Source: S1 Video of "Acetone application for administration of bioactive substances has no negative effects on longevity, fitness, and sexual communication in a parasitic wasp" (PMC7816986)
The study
The authors apply small volumes of acetone to the tiny wasp Nasonia giraulti (about 2 mm long; inbred strain NGVA2) and compare treated with untreated wasps in longevity, mating behaviour, offspring and male sex pheromone. They also use acetone solutions to give wasps hormones, a labelled fatty acid and dopamine.

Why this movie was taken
It documents the application method. A single N. giraulti wasp, sedated beforehand by 10 min on ice, lies on its back on an ice-cooled platform under a stereomicroscope. Pure acetone is delivered from a pulled glass microcapillary on a microinjector and micromanipulator to the tip of the abdomen, in three doses of 69 nl (207 nl in total). It is a single view with no fluorescent marker; the printed label reads "Application Acetone N. giraulti". The sex of this wasp, the frame interval and the scale are not stated, and no clock is printed.

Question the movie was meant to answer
How is the acetone applied, and what happens to the liquid and the wasp with each dose?

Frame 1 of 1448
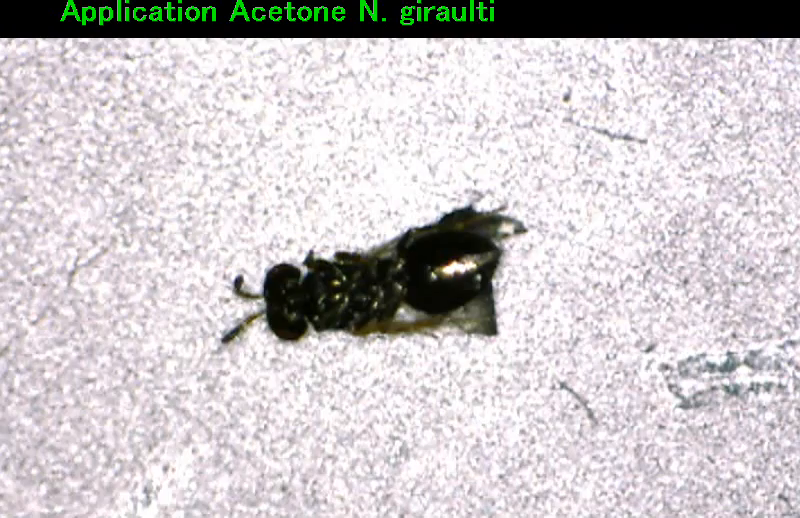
The wasp is in cold-induced sedation, and nothing has been applied yet: no capillary or liquid is in view. It lies belly up with the antennae held out in front of the head, the legs mostly folded against the thorax, and the wings spread beneath the smooth, rounded abdomen. This posture fits chill coma, in which cooling disrupts ion balance and excitability in insect nerve and muscle and so abolishes coordinated movement, reversibly if brief. One frame cannot prove immobility, and I would not assign a sex from it.

The cuticle is the barrier at issue. In insects generally, a chitin-protein exoskeleton is covered by a thin layer of wax and hydrocarbons that limits water loss and repels aqueous drops. Acetone has low surface tension, mixes with both water and many lipids, and evaporates quickly, so it should wet this surface, creep into the seams between the abdominal plates and probably carry solutes across. The abdominal tip also bears the anal and genital openings, a possible second way in, while spiracles along the body open into the air-filled tracheae.

The three doses will show how far the liquid spreads, how long it stays, and whether the sedated wasp reacts. Uptake itself is invisible here without a tracer.

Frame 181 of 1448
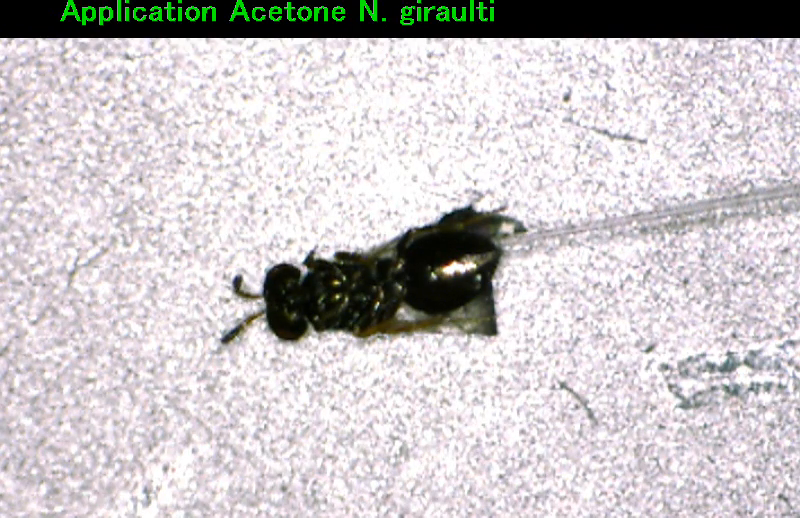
The wasp stays in cold sedation while the glass capillary is brought up behind it. The antennae, folded legs and wings hold the same posture throughout, which now supports the immobility a single frame could not prove.

The capillary comes into focus as it advances from behind and ends beside the abdominal tip and the wing margin. Whether it touches the cuticle cannot be judged from this view. No drop or wet film appears on the abdomen, wings or platform, so there is no sign yet that a dose has been given.

Insects generally carry touch-sensitive bristles near the end of the abdomen, and an alert wasp would probably walk away or kick at an approaching object. The lack of response fits chill coma silencing nerve and muscle, but if the glass has not made contact, touch sensitivity has not really been tested. The dry, still wasp is the baseline for judging the first dose.

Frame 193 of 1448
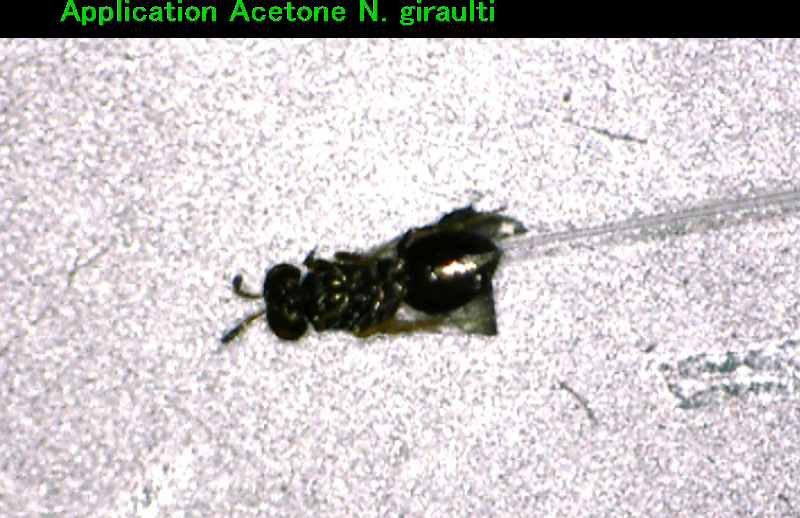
The wasp does not visibly change: the antennae, legs, abdomen and wings keep their posture, and the cuticle still looks dry, with no drop or film on it. Only the capillary moves, shifting slightly sideways away from the wing margin and toward the midline of the abdominal tip, so this is the operator aiming and not a response by the animal.

The abdomen and wings are not visibly pushed or dragged as the glass shifts, which suggests that any contact is light or absent. The wasp's stillness therefore remains consistent with chill coma but is still no real test of touch sensitivity. Aiming nearer the midline probably places the coming dose closer to the terminal plates and the anal and genital openings, where liquid could collect in the seams, rather than on the wing, which could draw some of it away.

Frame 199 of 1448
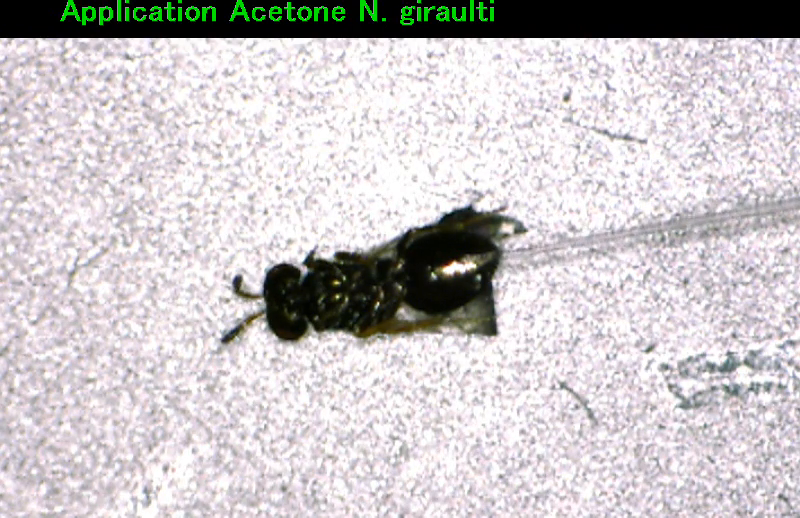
The wasp shows no visible change: antennae, legs, abdomen and wings hold their posture, and no drop or wet film appears on the cuticle or the platform, so the first dose has not visibly begun. The operator is still aiming, easing the capillary a little further in the same direction, so that it now points more nearly at the end of the abdomen.

The abdomen and the wing beside it do not follow the glass, so there is still no evidence of firm contact, and the stillness adds little about touch sensitivity beyond fitting continued chill coma. The waxy cuticle therefore probably remains unwetted, making this still a pre-dose baseline. Any movement that begins once liquid appears would need to be separated from liquid simply tugging on the wings or legs.

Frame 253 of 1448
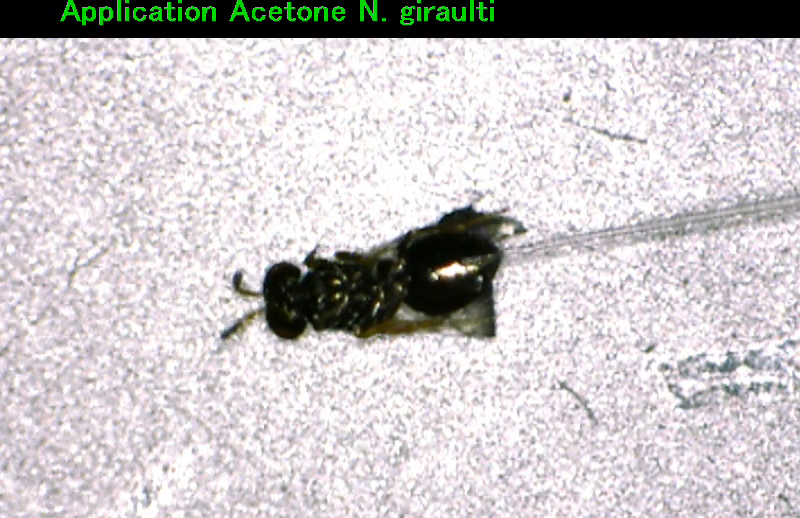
The wasp remains in cold sedation for most of this interval, but by its end the body seems to have pivoted very slightly as a unit. The abdominal tip and the wing corner beside it edge one way while the antennae edge the other, and marks on the platform stay put. The shift is barely resolvable, so I hold it loosely.

It coincides with the capillary changing angle and coming into sharper focus against the abdominal tip, so the likeliest cause is the glass touching the terminal plates and nudging a limp animal. An active response would more probably show as a leg kick, antennal flick or abdominal curl independent of the rest of the body, and none is visible. If contact is real, this is the first modest test of touch sensitivity, and the lack of reaction fits chill coma.

No drop or spreading film is evident, so the first dose has still not visibly begun.

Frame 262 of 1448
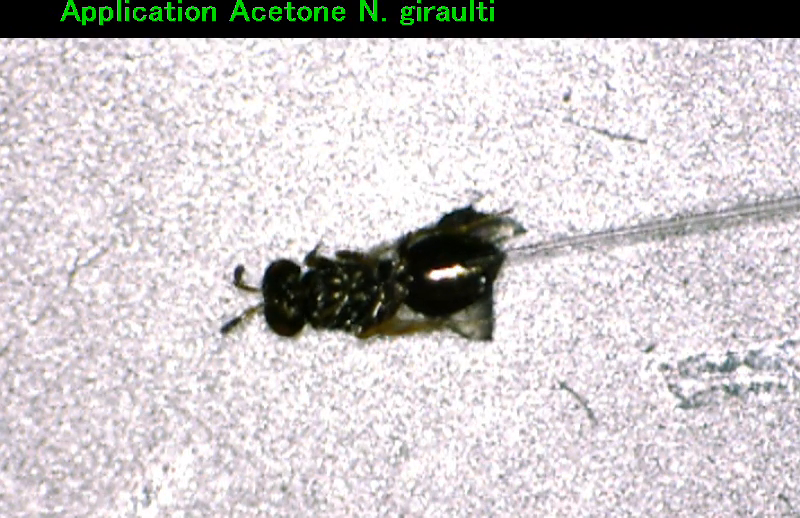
The wasp is being turned passively and remains in cold sedation. The head and antennae edge one way while the abdomen and the wing corner beside it edge the other, continuing the slight pivot I held loosely before. This strengthens the case that the glass is touching the abdominal tip, where the capillary now meets the terminal plates in sharper focus. The bright reflection on the abdomen also lengthens, so the body has probably rolled a little too.

The turn grows quickly, peaks just before the end and then springs about a third of the way back. That fits a limp body pushed against its springy wings and legs and partly rebounding, or the glass easing off. An alert wasp would more likely kick or curl its abdomen, but I see no convincing limb or abdominal movement separate from the body's turn. The contact is therefore a somewhat better, though still gentle, test of touch responses.

No drop or spreading film can be distinguished on the cuticle or wings, so this probably remains positioning before the first dose.

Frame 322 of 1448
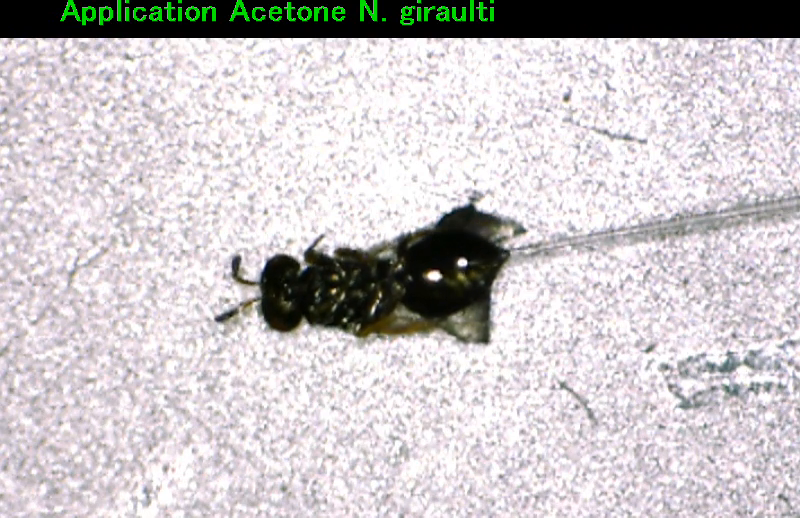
The first dose has begun: acetone is spreading forward over the wasp's abdomen from the tip. The body is first nudged again as a unit, and the abdomen keeps its single broad, dry reflection until about frame 307. A small sharp spot then appears nearer the tip, the link to the glass fills into a point, and the broad reflection shrinks back toward the thorax while faint pale markings appear behind it. The sharp spot is probably the smooth liquid surface, and the bright patch nearer the thorax is what remains of the dry cuticle's reflection, so the wet front has crossed only the rear part so far.

One leg, probably the hind leg lying across the wing beside the abdomen with its end projecting past the wing edge, abruptly leaves that place between frames 316 and 319 and seems to end up against the flank. The wing looks darker partly because the leg is gone. The body turns a little further at almost the same moment. Capillary pull by the spreading film explains both best, because acetone's low surface tension draws it between leg, wing and abdomen. A single reflex kick could look alike at this sampling, but no repeated kick or abdominal curl follows.

No pool is evident on the platform, and entry through the cuticle cannot be seen.

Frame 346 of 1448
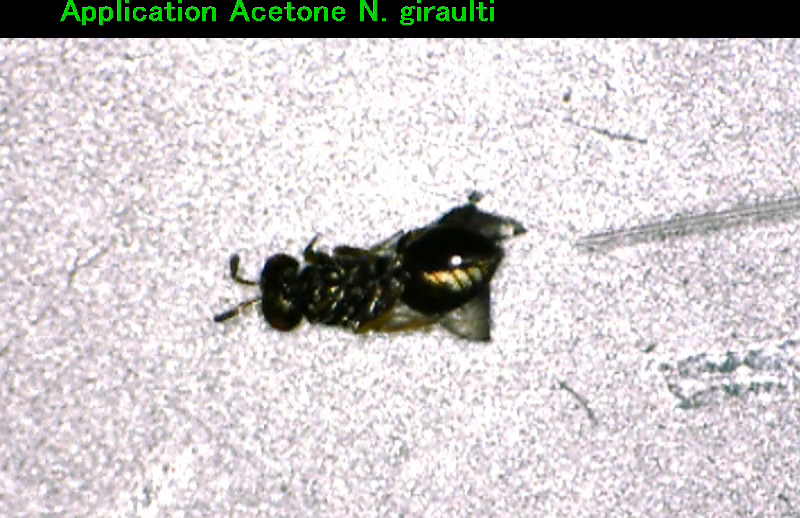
The acetone film finishes spreading over the wasp's abdomen, and the capillary then lets go. The last patch of dry reflection near the thorax vanishes by about frame 328, while the glass is still joined to the tip, so liquid has now covered the part that was dry. Pale bands develop on the flank from this moment and brighten over the next few frames, dividing along dark lines that match the overlapping abdominal plates and their seams. The link to the glass breaks only just after, so withdrawal did not start the change.

The bands probably show plates seen through, or shaping the surface of, a continuous film that settles as liquid is drawn into seams and beneath the wings. The sharp spot beside them persists, so the cuticle is probably still wet. No pool appears on the platform.

The body springs back slightly and then goes on creeping in its earlier direction after the glass has gone. The antennae and legs ride with it, and no kick or curl follows release. Liquid pulling on wings and legs, or the wings relaxing under the body, could drive this creep in a limp animal. Neither solvent nor withdrawal therefore provokes a clear reflex.

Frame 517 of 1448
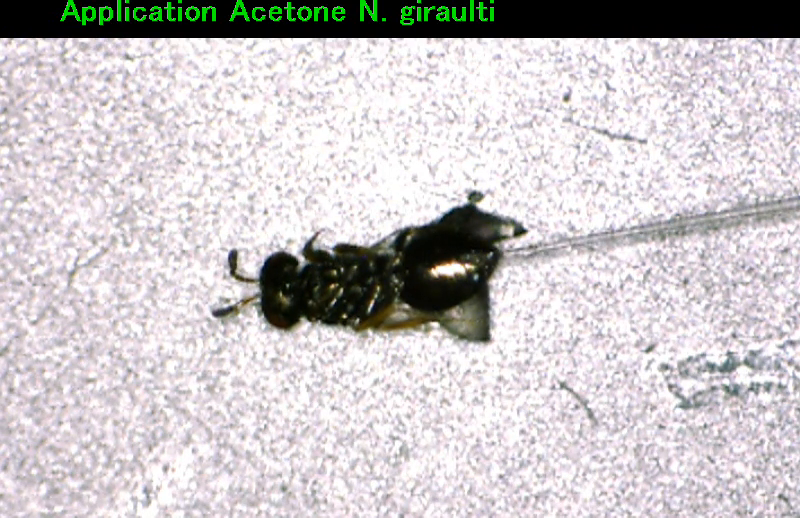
The acetone film on the wasp's abdomen dries off, and the dry cuticle's own reflection returns before the capillary comes back. The bands narrow first, then a bright reflection reappears nearer the thorax at about frame 400 and extends rearward until it meets the sharp spot. The spot is gone by about frame 440, leaving fine bright specks around the tip, so the liquid receded toward the rear. The glass stayed clear of the wasp during this change, and the body was by then still, which makes a roll unlikely and strengthens the case for a real first dose.

Evaporation probably dominates, although drainage under the wings or some entry cannot be excluded, and dissolved solutes would be left concentrated on the cuticle and in its seams. The front of the abdomen takes about 100 frames from first wetting to look dry again.

The body's slow creep continues for a short while and stops before drying is complete, with no limb movement that suggests muscle at work, so chill coma apparently outlasts this dose. The capillary is back at the abdominal tip at the end and nudges the body very slightly, probably for the second dose, with no new wetting evident.

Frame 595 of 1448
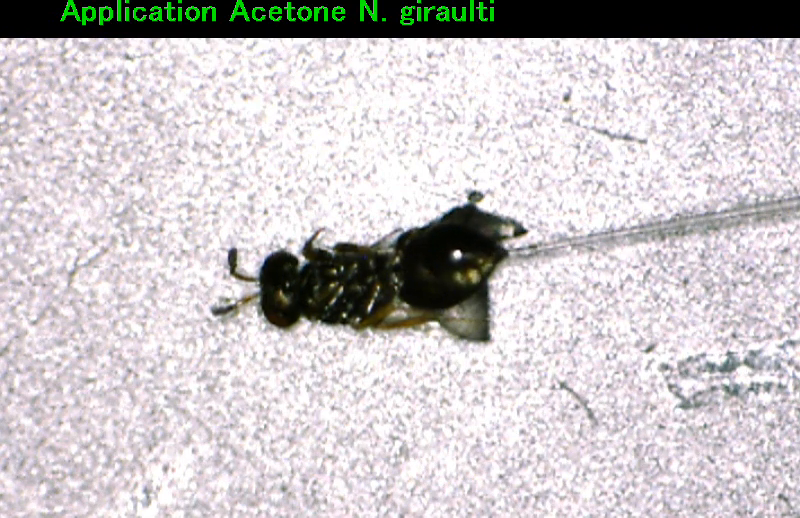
The second dose is now wetting the wasp's abdomen, spreading forward from the tip. The abdomen keeps its dry, broad reflection at first, while the capillary waits beside the terminal plates. A bright streak then appears near the tip, the link between glass and abdomen fills into a point, and the broad reflection soon shrinks and disappears, leaving one sharp spot and pale patches on the rear flank. This repeats the wet signs of the first dose while the body outline and capillary hardly move, so a new liquid film explains it better than a roll.

Acetone's low surface tension probably pulls it from the glass over the waxy plates and into their seams. The wings show no clear new change and no pool appears on the platform, so most of the visible liquid stays on the abdomen, although some could be hidden beneath it.

The antennae and legs do not react, consistent with continuing chill coma. Renewed wetting prolongs contact with cuticle and openings, but does not show entry.

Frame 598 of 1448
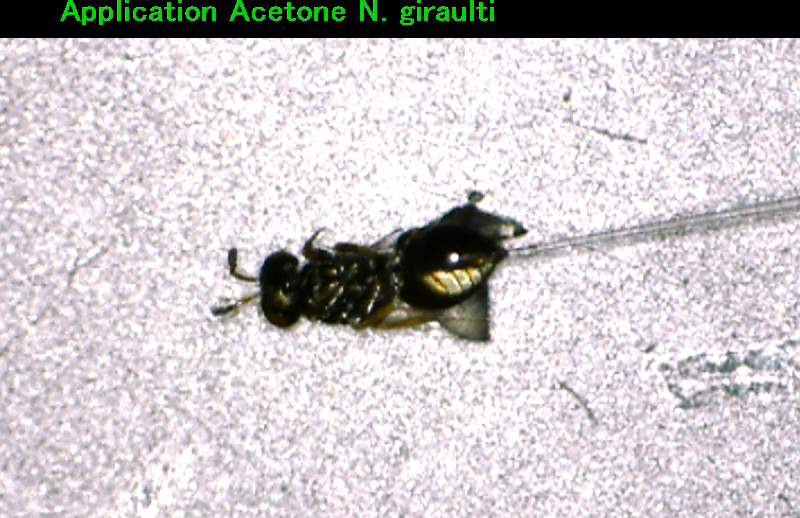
The acetone film from the second dose is abruptly reshaping over the wasp's abdomen. Within a couple of frames, the faint patches on the rear flank become a bright series of bands divided by dark lines, probably the overlapping abdominal plates and their seams. The sharp spot beside them persists and barely shifts, so the cuticle is probably still wet.

Such speed suggests a liquid surface snapping into a new shape, perhaps as acetone is drawn into the seams or under the abdomen, rather than gradual drying. The film could then reflect or bend light differently, making the plates stand out; wet cuticle letting paler tissue show through is another possibility.

The glass remains at the abdominal tip and the body does not turn. As with the first dose, the bands therefore come up once the film has covered the abdomen and before the glass lets go, although this time the change is more sudden.

Antennae and legs stay still, so chill coma apparently persists. Entry through the seams remains unproven.

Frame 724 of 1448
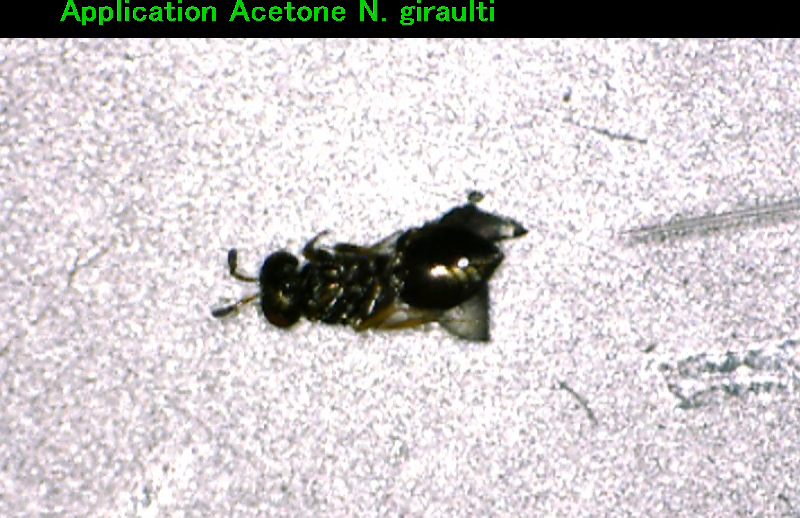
The second acetone film is thinning and drying from the front of the wasp's abdomen toward the tip, as after the first dose. The body shifts a little while the glass is still joined to the tip and swings back as it lets go at about frame 635, but the bands hardly change at release, so they do not depend on contact. They then narrow gradually, and late in the interval a broad, dry-looking reflection returns nearer the thorax, while bands and the sharp spot remain toward the rear. After release the abdomen does not turn, so a receding liquid edge explains this better than a roll.

Evaporation probably thins the film, while capillarity may hold the last liquid toward the narrowing tip and in the plate seams. In a treatment solution, that could prolong solute contact around the terminal openings, though nothing here shows entry, and some liquid may lie hidden under the wings. The front of the abdomen looks dry again about 150 frames after wetting began, longer than after the first dose.

One antenna and the end of one foreleg drift very slowly by a barely resolvable amount, without any flick, so chill coma apparently holds. The abdomen is not yet fully dry.

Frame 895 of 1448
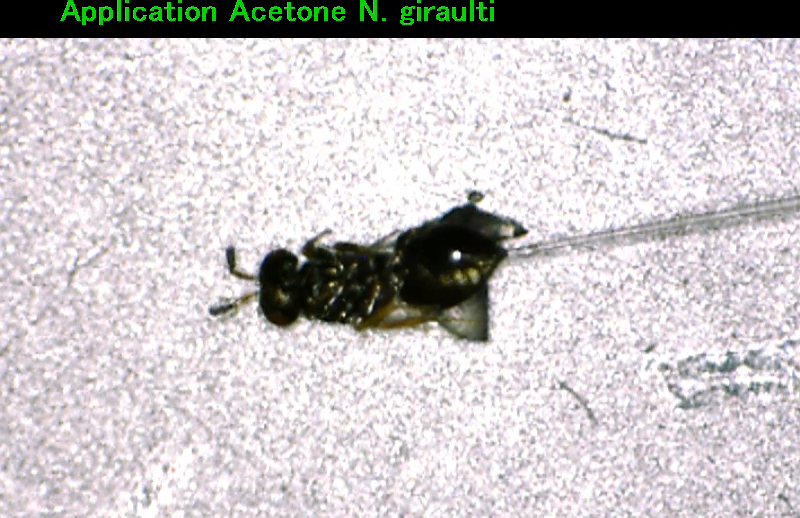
The wasp moves one antenna on its own, the first movement not explained by glass or liquid. From about frame 748 the antenna straightens forward over some 20 frames, then returns more slowly to near its starting place by about 800. The other antenna, head and body do not follow, and the glass is well clear. Muscle activity fits best, so the cold block of nerve and muscle is already incomplete; acetone vapour reaching the antenna is another possible trigger.

Meanwhile the second film finishes drying. The last bands and sharp spot give way to the broad reflection of dry cuticle, but a bright streak lingers at the tip until the capillary touches it, so some liquid may remain there. The returning glass nudges the body, yet the broad reflection stays, so contact does not itself produce the wet appearance.

The third dose then begins. A wet spot appears beside the tip at about frame 871, and over the next 20 frames the dry reflection shrinks toward the thorax and disappears as acetone spreads forward. The whole body edges slightly at the end, probably moved by glass or liquid.

Drying between doses probably keeps each film small and would let solutes build up on the cuticle in steps; uptake remains unseen.

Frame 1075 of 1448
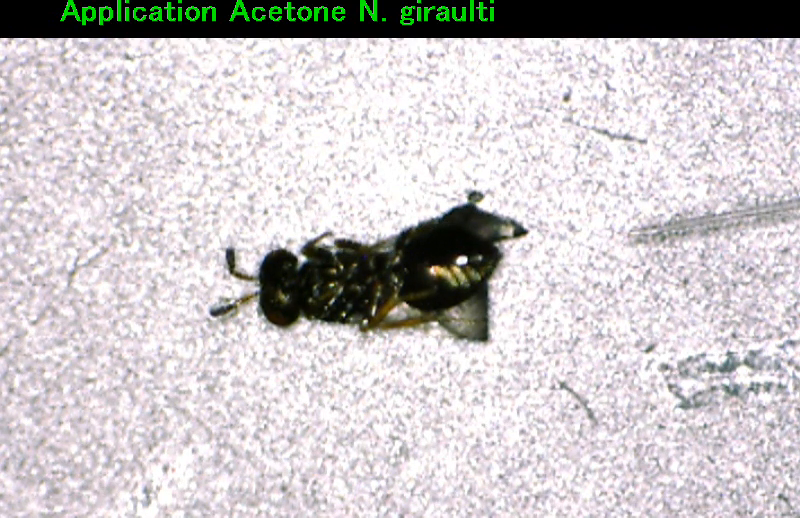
The third acetone film stays on the wasp's abdomen for most of this interval and only begins to thin near the end. The faint bands on the rear flank brighten while the glass is still at the tip, and the capillary lets go shortly afterwards. They then stay nearly stable before their forward edge narrows and breaks up, while the sharp spot broadens slightly toward the tip. Dry cuticle's broad reflection has not properly returned, so the rear abdomen is probably still wet. This film seems to last longer than the second, perhaps because liquid is held in the seams and under the wings, though dose size cannot be judged here.

Two legs begin to shift while the film is still there. A hind-leg segment rises from the edge of the abdomen to lie across its front, mostly between about frames 955 and 1045, and the leg's upper part steepens with it. On the other side, a middle leg slowly lifts from about frame 1000. The hind leg changes position instead of merely being uncovered. Slow return of muscle tone fits this, although elastic recoil of wet legs cannot be excluded without kicking or rhythm.

Both antennae and the body now hold still, so the antennal movement before this dose has not yet led to waking.

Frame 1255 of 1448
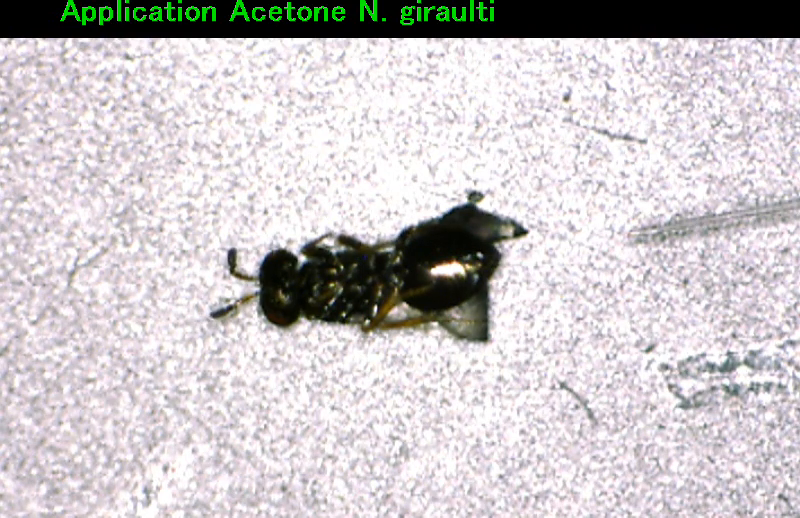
The wasp's muscles become active again as the third acetone film dries off its abdomen. At about frame 1093 the antenna that moved between doses flexes abruptly toward the head, then makes small flicks about every 16 frames. At about 1200 it reaches far forward and straightens, holds there, and draws back quickly at the end. The other antenna flicks weakly twice at first, then rhythmically from about 1222, and the middle leg on its side keeps rising with small jerks. Head and body stay in place and the glass is well clear, so this is muscle activity, not capillary pull.

The quick flick and slower return, repeated in separate appendages, fit bursts of motor activity. In locusts leaving chill coma, nerve and muscle resume with bursts (PMC5579280). Chill coma is therefore probably lifting, though acetone acting on nerves or as vapour is another possible cause. No kick or righting occurs.

The film meanwhile breaks up from the front, and dry cuticle's broad reflection returns about 215 frames after wetting began, the longest of the three. The last bright spots linger toward the tip before fading.

The movements suggest that the wasp has survived all three doses so far, though not that it is unharmed.

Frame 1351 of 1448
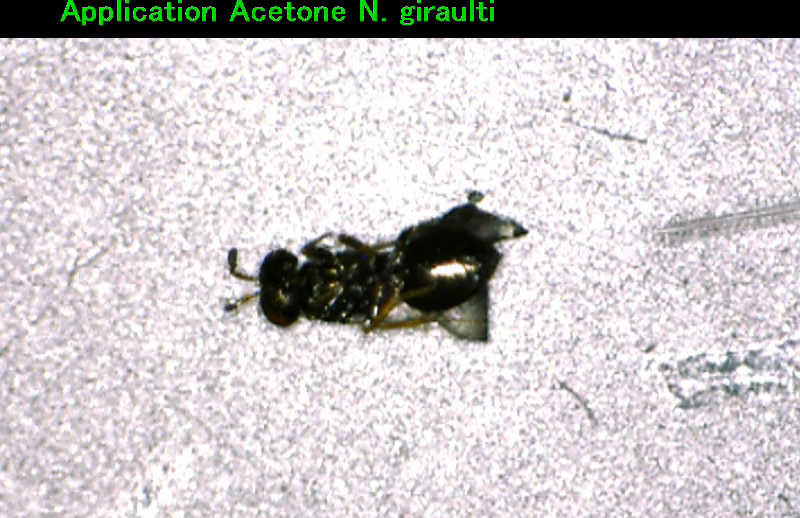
The wasp keeps both antennae twitching while the one that had extended folds back toward the head. That antenna does not return smoothly: its club draws in by small steps and rebounds, quickly at first and more slowly toward the end. The other antenna flicks repeatedly about every 9 to 15 frames around a nearly fixed position, and the middle leg on its side continues to rise slightly with similar small jerks. Rhythmic movement of separate appendages, with the glass well clear, needs active muscle and is not elastic return alone.

Recovery is still partial. The head, thorax and abdomen hold still, and the wasp does not kick, right itself or groom, as an alert insect probably would. Twitching without coordination fits nerve and muscle regaining excitability before whole-body control returns. Continued cooling by the platform may be holding it there, and an excitatory effect of acetone cannot be excluded without an untreated wasp.

The abdomen keeps the broad reflection of dry cuticle, so the third film has visibly gone, though liquid hidden under the wings or in the seams cannot be ruled out. The capillary backs farther away near the end without wetting it again, consistent with dosing being complete.

